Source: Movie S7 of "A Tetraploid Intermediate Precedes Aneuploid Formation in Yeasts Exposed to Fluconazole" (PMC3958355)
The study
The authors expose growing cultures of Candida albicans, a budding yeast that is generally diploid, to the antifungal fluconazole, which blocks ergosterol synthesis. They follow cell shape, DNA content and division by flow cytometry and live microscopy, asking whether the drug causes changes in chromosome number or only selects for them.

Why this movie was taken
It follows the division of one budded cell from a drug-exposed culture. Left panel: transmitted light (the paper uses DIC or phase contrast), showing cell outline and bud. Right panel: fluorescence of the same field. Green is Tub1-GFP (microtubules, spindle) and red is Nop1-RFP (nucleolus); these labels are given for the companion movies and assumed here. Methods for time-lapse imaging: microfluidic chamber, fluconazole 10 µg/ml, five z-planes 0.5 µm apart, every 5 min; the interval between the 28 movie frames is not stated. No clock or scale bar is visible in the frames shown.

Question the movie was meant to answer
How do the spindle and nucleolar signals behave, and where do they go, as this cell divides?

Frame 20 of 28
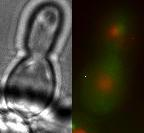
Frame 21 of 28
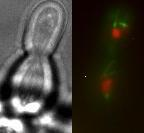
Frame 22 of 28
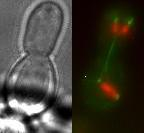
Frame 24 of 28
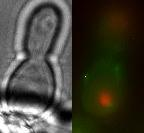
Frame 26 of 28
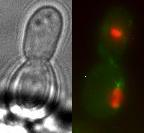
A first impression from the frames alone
One mother pole lies on the neck side of the nucleolar material, the reverse of the usual late-anaphase order. Frames: in frame 19 one splayed tubulin end sits near the neck and the other at the mother's far side, with both mother Nop1 portions between or deeper. In frames 22, 23 and 27 a focus sits at or near each end of the elongated Nop1 mass, and one faces the neck. In the bud, by contrast, both foci lie on the tip side of the Nop1 portions in frames 21-22. Established: in late anaphase the nucleolus usually trails between its pole and the spindle middle, so a mother pole should lie on the far side of its nucleolus. Inference: the neck-side pole's nucleus has turned round, or both mother nucleolar portions share one envelope or are stuck together with poles at opposite ends, or both were carried mainly by the deeper spindle. Any of these would bear on whether the mother got two independent nuclei.

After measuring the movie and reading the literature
Two spindle ends flank one nucleolar mass
In one fluconazole-treated yeast cell dividing with two spindles, the two spindle ends left in the mother sit on opposite sides of the nucleolar material, one of them facing the bud; a one-spindle cell in another movie shows a smaller version, so this order alone does not show abnormal nuclei.

The open question is whether a fluconazole-treated Candida albicans cell that sends two spindles through the neck leaves its mother with two independent nuclei. This strain marks only microtubules and nucleolus, so that cannot be settled here.

The picture the first reader described is real in this one cell. In 8 of the 10 frames from 19 to 28 a tubulin focus lies neckward of the mother's Nop1 mass, and a second lies at or near its deep edge; the other two frames are blurred. The foci are almost opposite each other about the nucleolar mass, 156-180 degrees in the frames measured from 19 to 27. In the bud at frame 22 both foci are on the tip side. The neck-side focus lies on the line of a bundle from the bud and outlives it, which suggests a pole, though signal between bundle and focus is weak.

Two comparisons limit the meaning. In S3, a drug-exposed cell with one spindle, the mother focus passes from beyond its nucleolus to 3-6 px on the bud side while the spindle, at nearly constant length, slides 23 px toward the bud. So a bud-side focus can arise without a second spindle. In S5, 0 of 4 anaphase poles are reversed. No-drug movie S2 cannot be read for this.

I tested whether sliding also explains S7. It fits frames 15-19 weakly, with the spindle not tracked in between. It fails for frames 19-23: the neck-side focus moves 21 px deeper, the spindle doubles in length, and the nucleolar mass still lies ahead of it. Sliding is therefore a rival, not my first choice.

The best account is two poles flanking one joined nucleolar mass, in a shared nucleus or in nuclei stuck together. Two portions become one mass by frame 22, the authors call the cell tetraploid, and S8 shows two mother foci flanking nucleoli that later merge. I put this at about 55%, and a truly shared nucleus at about 35%. Rotation of a separate nucleus, projection, and a non-pole focus remain possible.

Fig 6A prints the relevant frames, but the passages I read do not mention the order. The nearest other paper shows poles leading a lagging nucleolus in arrested baker's yeast. What is left as new is a description of one cell, of low interest without an envelope marker and more cells.

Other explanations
(a) Spindle drawn toward the bud, nucleolus trailing: about 30% as the main cause in S7. I tested this.
For, in S3 (1 cell): spindle length stays 45-51 px while its midpoint moves 23 px toward the bud (30 to 7), and the mother focus goes from 1-8 px beyond Nop1 (frames 12-16) to 3-6 px on its bud side (frames 20-22).
Against, in S7: only a move of the left spindle's mother end from s=22 (frame 15) to 8 (frame 19) fits, with the midpoint shifting 11 px and identity not tracked through frames 16-18. From frame 19 to 23 the spindle lengthens (34 to 70 px), its midpoint stays (-7 to -6) and its mother focus moves 21 px deeper, yet Nop1 stays ahead of it, 9-15 px deeper. A trailing nucleolus would not do that.
(b) One of two separate nuclei turned round: about 15%. A pole can change side after spindle loss (S5 top bud, frames 36 and 50), but in S7 the order precedes spindle loss.
(c) Projection: about 10%. Against: 8 frames; a 63 px (about 7.5 um) pole separation in a 2 um stack. The stack cannot be viewed.
(d) Neck-side focus is a bundle end or cytoplasmic array: about 15%. For: weak signal between bundle and focus. Against: it persists in frames 25-28.
These overlap and need not sum to 100%.

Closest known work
Nearest, PMC3958355 (source, opened): pictures this cell, reports one tetraploid nucleus with two spindles and nuclei with more than two poles; does not describe pole order around the nucleolus.
PMC5365125 (opened): Cdc20-depleted S. cerevisiae; spindle with its poles moves through the neck while the nucleolus stays in the mother in over 95% of cells. Same: poles can lead the nucleolus. Differs: arrested, one spindle.
PMC11423813 (opened): normal C. albicans nucleolar segregation with bulk chromatin. PMC4767323 and PMC7822594 opened: nothing on pole order in the passages found.
Left as new: a description, in one cell, of two mother poles at opposite ends of the nucleolar mass after both spindles cross. Searches 15-17, 27-29 and 34 showed no title or opening reporting it.

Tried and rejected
My first draft put the trailing nucleolus first at 65%. The added spindle length and midpoint test supported it in S3 but went against it in S7 frames 19-23, so it is now a rival at 30%. Masked fixed hot pixels; excluded blurred frames 20 and 24. The left spindle could not be followed through frames 16-18. S2 poles and S6 anaphase foci could not be resolved, so they count neither way. Nop1 intensity was not used to assign portions to poles because of focus changes and saturation.

